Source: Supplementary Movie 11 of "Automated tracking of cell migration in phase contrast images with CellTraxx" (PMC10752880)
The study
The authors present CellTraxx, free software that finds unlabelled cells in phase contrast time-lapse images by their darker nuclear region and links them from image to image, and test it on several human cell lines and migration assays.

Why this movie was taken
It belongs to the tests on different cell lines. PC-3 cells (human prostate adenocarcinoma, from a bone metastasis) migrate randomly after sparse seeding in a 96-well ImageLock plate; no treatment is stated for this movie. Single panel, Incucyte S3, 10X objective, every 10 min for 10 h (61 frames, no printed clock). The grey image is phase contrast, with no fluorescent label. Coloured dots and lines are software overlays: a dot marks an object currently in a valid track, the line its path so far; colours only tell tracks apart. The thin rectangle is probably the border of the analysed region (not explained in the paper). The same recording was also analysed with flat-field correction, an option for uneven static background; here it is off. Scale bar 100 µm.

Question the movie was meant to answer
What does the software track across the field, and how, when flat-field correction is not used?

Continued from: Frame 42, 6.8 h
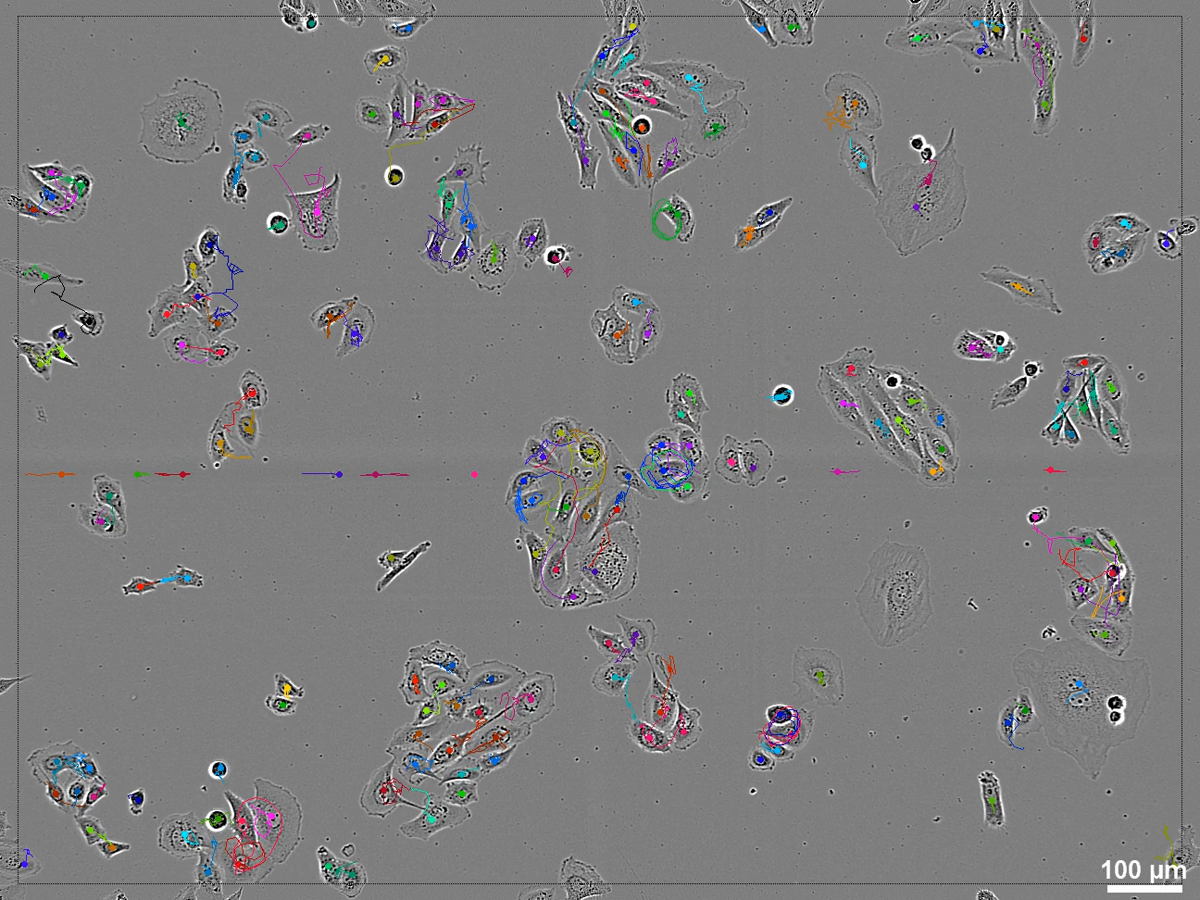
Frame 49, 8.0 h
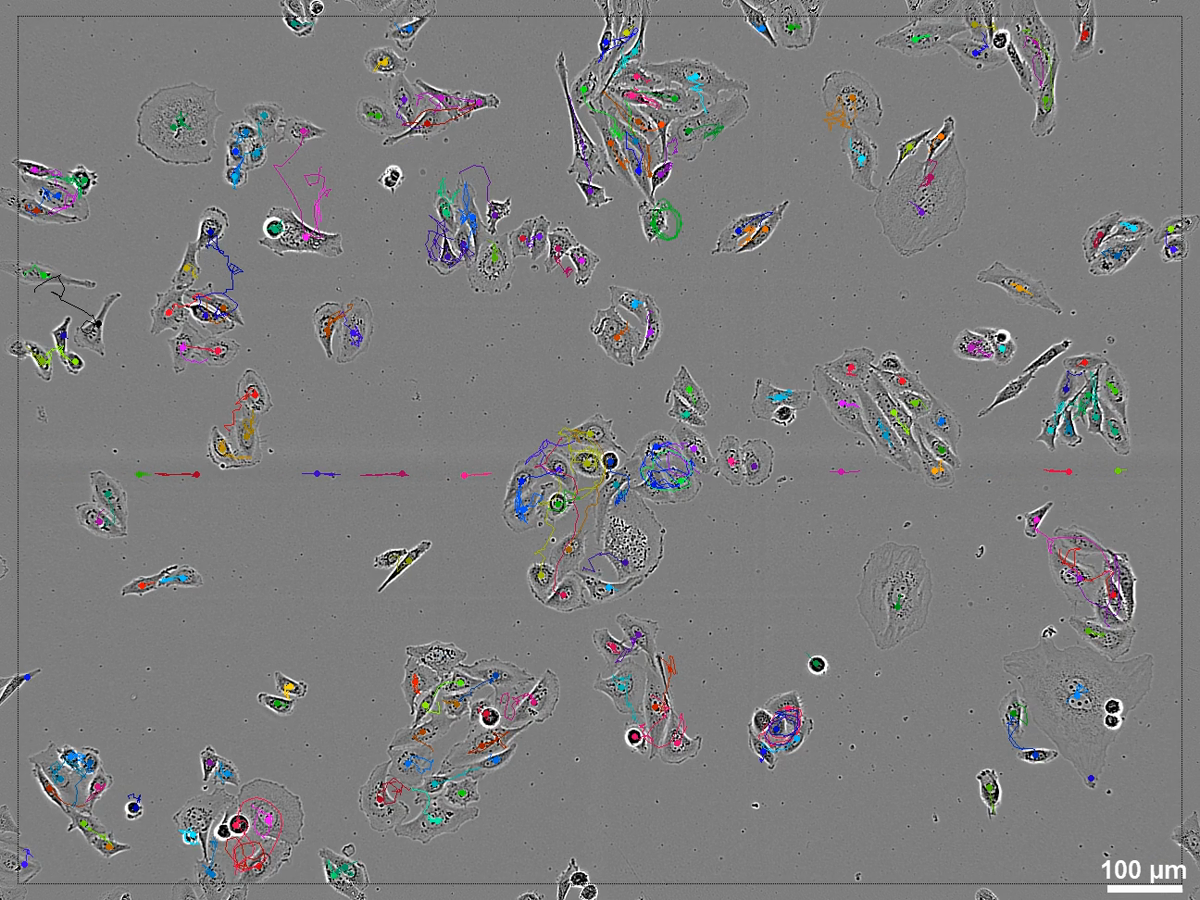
The cells are leaving mitosis and regaining adhesion while others round up. The ball under the upper-left row cleaved by 7.7 h, confirming that it was mitotic, and the doublet on the upper-right giant has spread into two spindles. The undecided ball near the right-hand group now looks like a division too, since its two bodies have become similar, aligned spindles. The ball that sent out arms beside the small clump right of the upper-left groups has likewise become two spread cells by 7.8 h. The solitary flat disc below the band balled up between 7.3 and 7.8 h, and cells in both central groups also rounded, probably for mitosis.

Migration continues alongside. One cell rounded the top of its clump and descended its far side, travelling about 80 µm. Another slid down the edge of the upper central group, drawing out a long tail, as expected when rear adhesions release slowly.

The flat giant below the band regained its dot, confirming the earlier detection gap.

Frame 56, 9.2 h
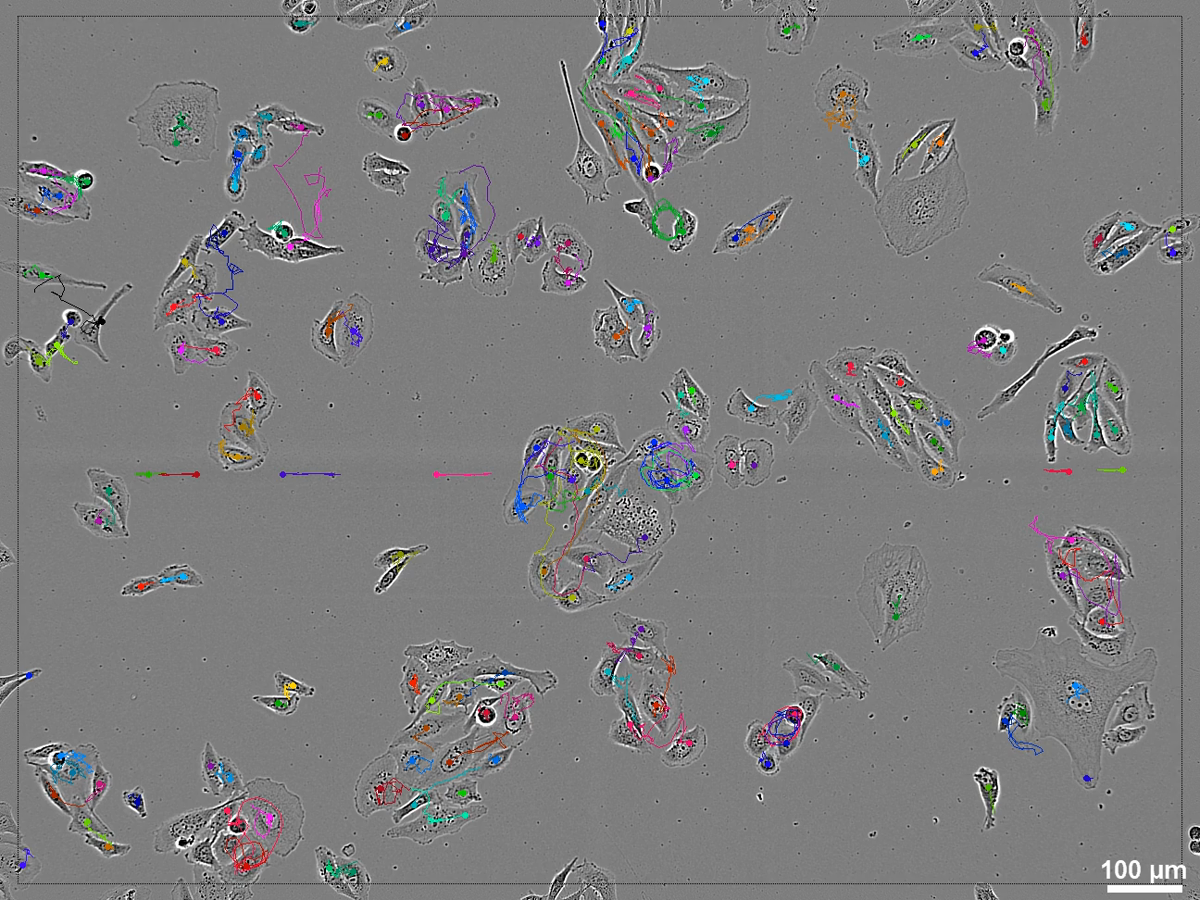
Cells that rounded around 8 h are completing mitosis. The former flat disc below the band cleaved by 8.3 h, and its two daughters have already elongated. In the central group, one ball cleaved at about 8.3 h and flattened, while its neighbour stayed round until it cleaved around 9.0 h. Others remain single, including the ball in the lower central group, so arrest or slow mitosis cannot be excluded. New balls appeared in the upper-left row and near the left border.

The bright pair on the binucleate giant at lower right, round since the start, finally spread at 8.7–8.8 h into two cells with one nucleus each. They stayed round far longer than freshly divided daughters here, so they were probably alive but poorly attached on the giant, and have only now gripped the substrate.

The cell sliding down the upper central group has broadened at its lower end but still holds a long, thin tail, suggesting that its rear adhesions outlast its advance. A small neighbour left it and crawled roughly 60 µm sideways.

The upper-right giant has lost its dots although it remains spread, as do several daughters without dots. Some false band tracks ended with no cell lost, supporting the background reading.

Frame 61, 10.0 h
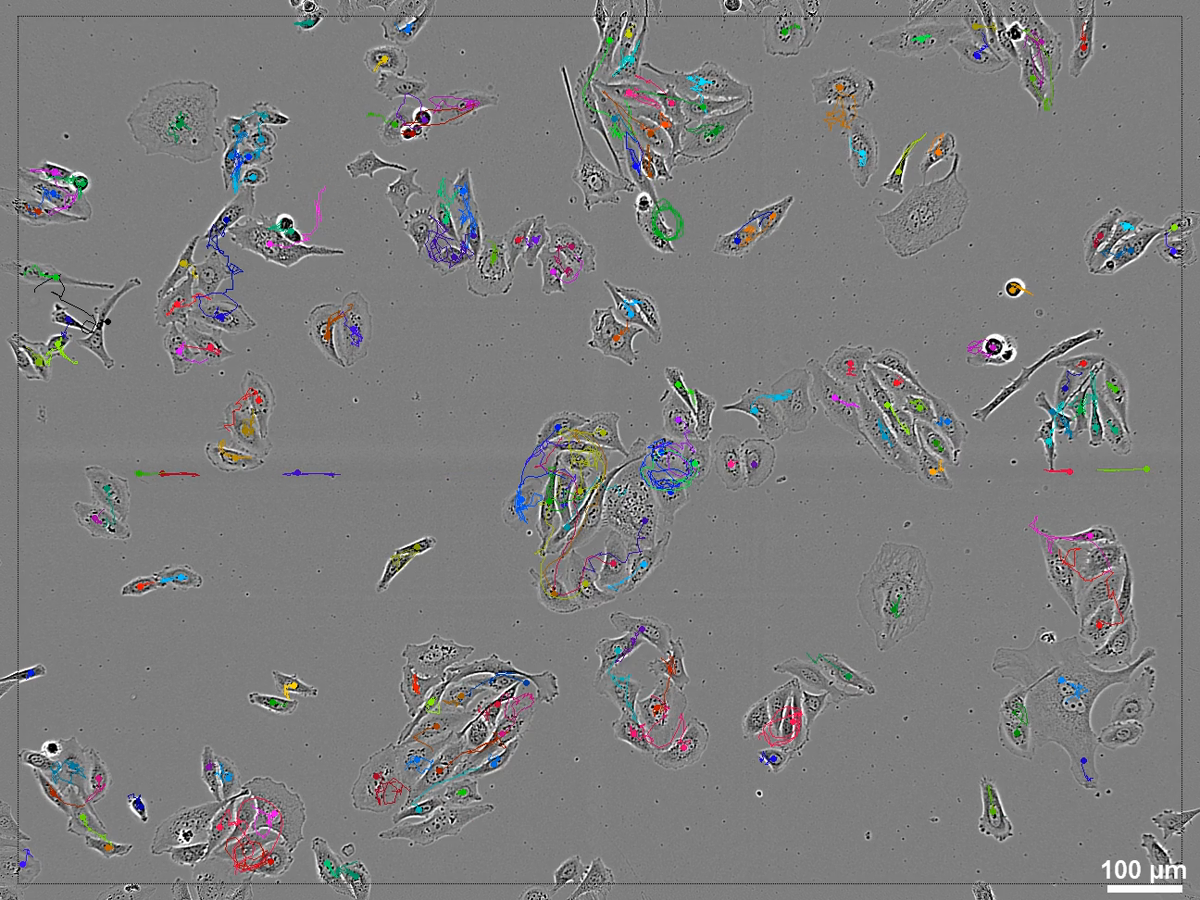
The cells that were still round at 9.2 h are mostly completing division, which weakens the arrest reading. The ball in the lower central group gave way to elongated cells by 9.8 h. The ball at the base of the upper central group cleaved by 9.7 h, and the one in the curled cluster right of the lower centre is now adjacent spindles. The ball above the tapering cell at upper left cleaved only by 10.0 h, while the one near the left border stays single.

Other cells are newly rounding: the isolated spindle at right became a ball by 9.8 h, probably entering mitosis. Below the upper central group, another balled up by 9.3 h but has not cleaved.

The cell beside the upper central group still keeps its long tail, so its rear adhesions hold. The pair below the upper-left row has drawn apart.

To the end, tracking follows many real cells but misses the upper-right giant and retains false band tracks, so track counts mix migration, division and background.

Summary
PC-3 cells alternate between adherent crawling and division. Crawling is probably driven by actin-based protrusion, integrin grip and actomyosin-powered rear release, none of which is labelled here. Directions stay uncoordinated. One cell snapped in a long tail at 0.7–0.8 h, another still held its tail at 10 h, and a few small cells travelled 60–80 µm along neighbours. Many others turned in place or barely moved.

Division ran asynchronously throughout. Spread cells rounded up, often cleaved, then re-spread as daughters. One round cell divided by 0.7 h, and a flat disc that rounded at 7.3–7.8 h cleaved by 8.3 h. Another divided apparently into three by 1.3 h, but two of these daughters merged into one large granular cell by about 3 h and stayed so to 10 h. Daughters commonly stayed adjacent, so groups became fuller by 10 h, although some pairs crawled apart.

Very large flat cells mostly spread without travelling, though the wedge-shaped one reshaped and shifted. The lower-right giant, visibly binucleate, went from tailed (0 h) to concave (3.3 h), disc-shaped (5.2 h) and multi-armed (10 h).

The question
Without flat-field correction, the software follows many real cells by their dark nuclear region, giving short, irregular or looping paths, and many rounded cells are also tracked. It also tracks cell-free substrate: straight, back-and-forth paths along one horizontal band, first seen at 0.2 h, about six at 1.2 h, about ten at 2.2–3.3 h and five at 10 h. One of them drifted about 90 µm in 2.5 h, as far as real cells, so such tracks would distort migration measurements. The corrected analysis of the same recording (Supplementary Movie 10) shows no dots on the cell-free parts of this band, which strongly supports uneven static background passing as nuclei. Some cells are missed, such as the upper-right giant at 10 h; two dots can mark one large cell, and one dot sits on the tip of the lower-right giant from 8.0 h. The movie clearly shows what is tracked, but the detection steps themselves are not shown.

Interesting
1. Some pairs and small clusters rotate with little net travel. The pair below the upper central group made about five turns, 1.5 h each at first and about 2.2 h later. When one partner left by 5.3 h, the other kept circling the same way to 10 h. The four-cell cluster right of the central group turned in the opposite sense, so stage drift or flow is unlikely. Unconfined epithelial colonies can also rotate [PMC9943890]. The rotation is certain; its cause is not, but a lone circling cell points to its own persistent polarity rather than cadherin coupling alone. Labelling nuclei and actin and blocking cadherins or Rac would test it.

2. The merging of two daughters after the apparent tripolar division could create a giant cell within the movie. Several other giants did not visibly divide in 10 h, while smaller cells divided often, and one is binucleate. Multinucleate giant cells are known in a metastatic PC-3 variant [PMC4633180], and cytokinesis failure and cell fusion produce polyploid cells in heat-stressed cancer lines [PMC6721694]. I am fairly sure of the merged outline but unsure of ploidy or extra centrosomes. A membrane label with DNA and centrosome staining, and a FUCCI cell-cycle reporter over several days, would test this.

3. A round pair stayed on or within the lower-right giant from 0 to 8.5 h, then spread beside it at 8.7–8.8 h as two cells with single nuclei. It most simply rested on top, poorly attached, but it may have been internalised and escaped (cell-in-cell). Overlap makes internalisation speculative. Confocal imaging with two-colour membrane labels would decide.

